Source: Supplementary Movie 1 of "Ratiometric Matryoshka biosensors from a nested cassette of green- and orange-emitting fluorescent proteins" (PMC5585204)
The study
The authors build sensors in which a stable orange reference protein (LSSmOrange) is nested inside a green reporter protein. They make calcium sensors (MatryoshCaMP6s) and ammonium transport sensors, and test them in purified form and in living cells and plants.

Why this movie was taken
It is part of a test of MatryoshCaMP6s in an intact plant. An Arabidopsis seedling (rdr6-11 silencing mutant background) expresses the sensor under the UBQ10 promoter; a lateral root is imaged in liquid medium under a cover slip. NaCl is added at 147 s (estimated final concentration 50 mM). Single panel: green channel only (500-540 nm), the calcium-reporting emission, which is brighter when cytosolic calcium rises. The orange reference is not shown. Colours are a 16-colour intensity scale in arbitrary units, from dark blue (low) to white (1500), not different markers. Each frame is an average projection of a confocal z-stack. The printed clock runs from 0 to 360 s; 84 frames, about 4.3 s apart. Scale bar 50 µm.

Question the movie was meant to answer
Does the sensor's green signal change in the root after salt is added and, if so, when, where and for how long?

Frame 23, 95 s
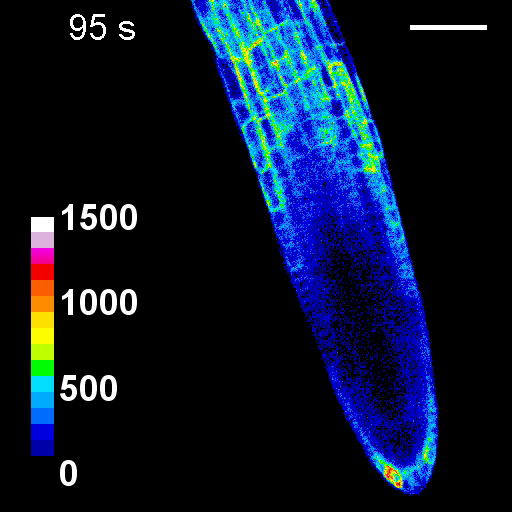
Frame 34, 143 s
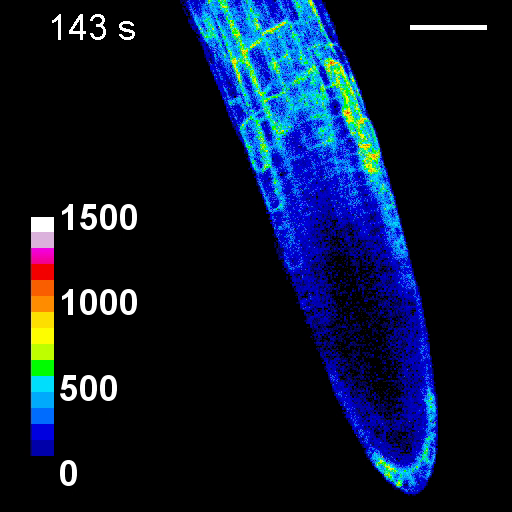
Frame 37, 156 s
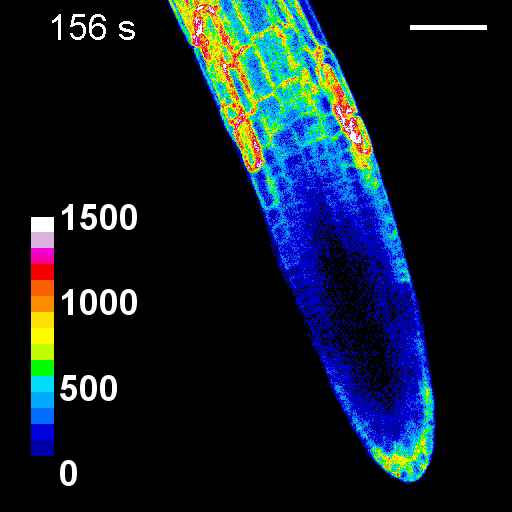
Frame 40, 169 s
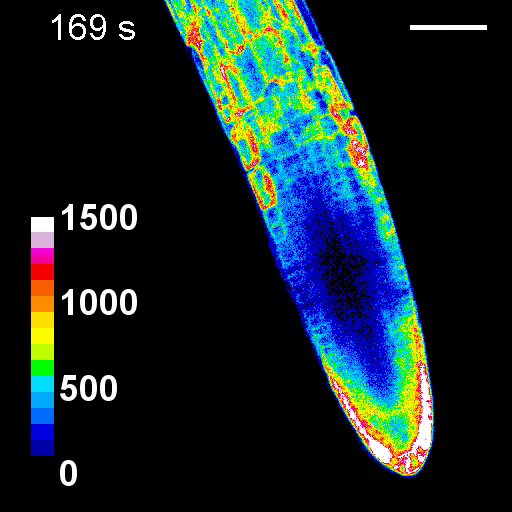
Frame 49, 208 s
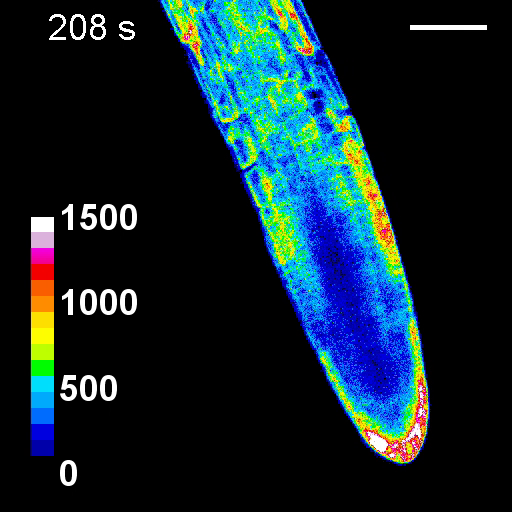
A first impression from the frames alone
The tip starts its own salt response inside the cap, and the starting point recovers first. In the frames, the inner cap brightens at about 156 s while the outermost cap and the meristem shootward of it are still near baseline. The cap flanks follow by 160 s and fronts run shootward. By 169-173 s a dim pocket opens in the inner cap where the rise began and has widened by 182 s, while the flanks are still bright. The notes report that the green-to-orange ratio rises there first (0.5 to 1.7) and halves by 182 s, so sensor amount is not the cause. Salt seeping inward from the surface would predict the opposite order. Inference: columella cells may be the most sensitive cells, or may receive a relayed or mechanical signal, and they then clear quickly, leaving a recovered wake behind the front.

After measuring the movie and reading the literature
Salt's calcium rise is fastest inside the root cap
In the one salt-shocked Arabidopsis lateral root filmed, the tip's calcium signal rose fastest about 20 µm inside the root cap, spread shootward at about 5 µm/s, and faded within about 20 s in tissue just behind its starting point while the outer cap stayed high.

This is one root and one salt addition; the paper's other movies are channels of the same root. Single planes, a salt tracer, and pH or osmotic controls do not exist here, so the cause is untested.

Two parts of the root answered separately. The elongation zone rose by 151-152 s. The tip followed at 152-156 s, while the meristem between was still at baseline.

At the tip, the main rise leads inside the cap. I recovered intensities from the colour scales and aligned frames on the tip. The earliest half-rise is a compact spot 22.6±3.6 µm behind the tip, about where brightfield shows dark, presumably starch-filled cells. At 156 s its ratio has gone from 0.37 to 1.78; the outer cap, from 0.37 to 0.46. All 7 outer-cap zones and 8 side zones reached half-rise later. Orange inside stays flat. The front runs shootward at 5.0 µm/s.

Some evidence goes the other way. The lag is under one frame (156.4 against 160.0 s). At 10% of the rise, recomputed green/orange puts 2 of 7 outer zones ahead of the inner cap, though the ratio movie puts none ahead. Raw outer-cap green also climbs first, together with orange as the tip moves. So the inside leads the main rise; where the first flicker starts is open.

The recovery claim needs correcting. The starting spot recovers late (half-decay 241-285 s). First to fall is tissue just shootward, 31-40 µm deep, at 175-179 s with steady orange. At 182 s the 28-40 µm midline keeps 38% of its peak rise, its flanks 57-71%. The dim green patch at 164-169 s is low sensor, not recovery.

The interpretation is only partly supported. Salt can cross 20 µm in about a second, so inner-first timing does not exclude salt seeping inward; inner cells may simply be quicker. The outer cap's heavy orange and the z-average may blunt its ratio. A mechanical trigger stays open, because the tip shifted about 6 µm just before.

The source paper gives whole-field kinetics; Fig. 3d shows the low tip at 186 s without comment. A 2023 study already reports columella-first calcium and a 5.9 µm/s shootward wave after NaCl at the tip, and describes this dataset as starting in the root cap. A columella-specific line instead responded after 12 min. Left as possibly new: the order within the cap and the quickly recovering pocket.

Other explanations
1. Projection, mixing or baseline: outer-cap orange is about 1000 against 150-250 inside and its ratio peaks at only about 1-1.5, so an early outer rise could be blunted. For: early outer green and the 10% crossings in a check. Against: green/orange at f37 is up 1.3-1.6-fold in the outer midline zones but 3.2-3.9-fold at 20-28 µm. About 15%.
2. Movement or focus: tip shifts about 10 px (6 µm) between f34 and f36. Against: inner orange flat (261, 243, 229) while green quadruples. Under 5% for the inner rise, but it may explain early outer green. Cap compression of about 4 µm (by eye) blurs positions; the fall spans about 31-42 µm, too wide for that alone.
3. Relayed or mechanical trigger: elongation zone rises earlier and the root contracts. Against a calcium relay: intervening meristem silent. About 25%.
4. Cytosolic alkalinisation brightening the sensor: salt alkalinises meristem and elongation zone (PMC9960406, abstract only); no pH control sensor in planta. Against: up to 8-fold green/orange change and a sharp front. About 5%.
5. Pocket due to sensor loss: orange steady; under 5%.

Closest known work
Nearest opened: PMC9871814 (Allan et al. 2023; text; figures and videos not viewed). Same: NaCl at the tip raises calcium first at the columella, then a shootward wave at 5.9 µm/s (here 5.0); salt at the differentiation zone later raises the tip. It describes this dataset as starting in 'defined cells of the root cap'. Left as new: inner-before-outer half-rise within the cap and the early inner recovery, not found in the passages read; its videos may show them.
PMC7503278 (passages opened): columella-specific GCaMP3 responds to NaCl only after about 12 min, which conflicts with 5-9 s here; sensor and application differ.
PMC10286661 (searched passages only): apical eATP calcium, different stimulus.
PMC9176234, PMC9960406: abstracts only. Choi 2014 and Feng 2018 seen only as cited.

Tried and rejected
Sensor amount as the cause of the late pocket: rejected (orange steady), but accepted for the green patch at 164-169 s. Motion as the cause of the inner rise: rejected by flat orange. Display clipping: affects only the outer cap after about 160 s. Recomputed green/orange: half-rise order holds, 10% onset order does not in 2 of 7 outer zones. With the peak window extended to 62 frames, outer-cap ratio half-times are unstable (up to 184.6 s against 160 s in green/orange), so early-peak windows were used. Left, right and tipward speed fits were too noisy (r 0.18-0.50). No paper search found the layer order or pocket; absence from open-access abstracts is weak evidence.

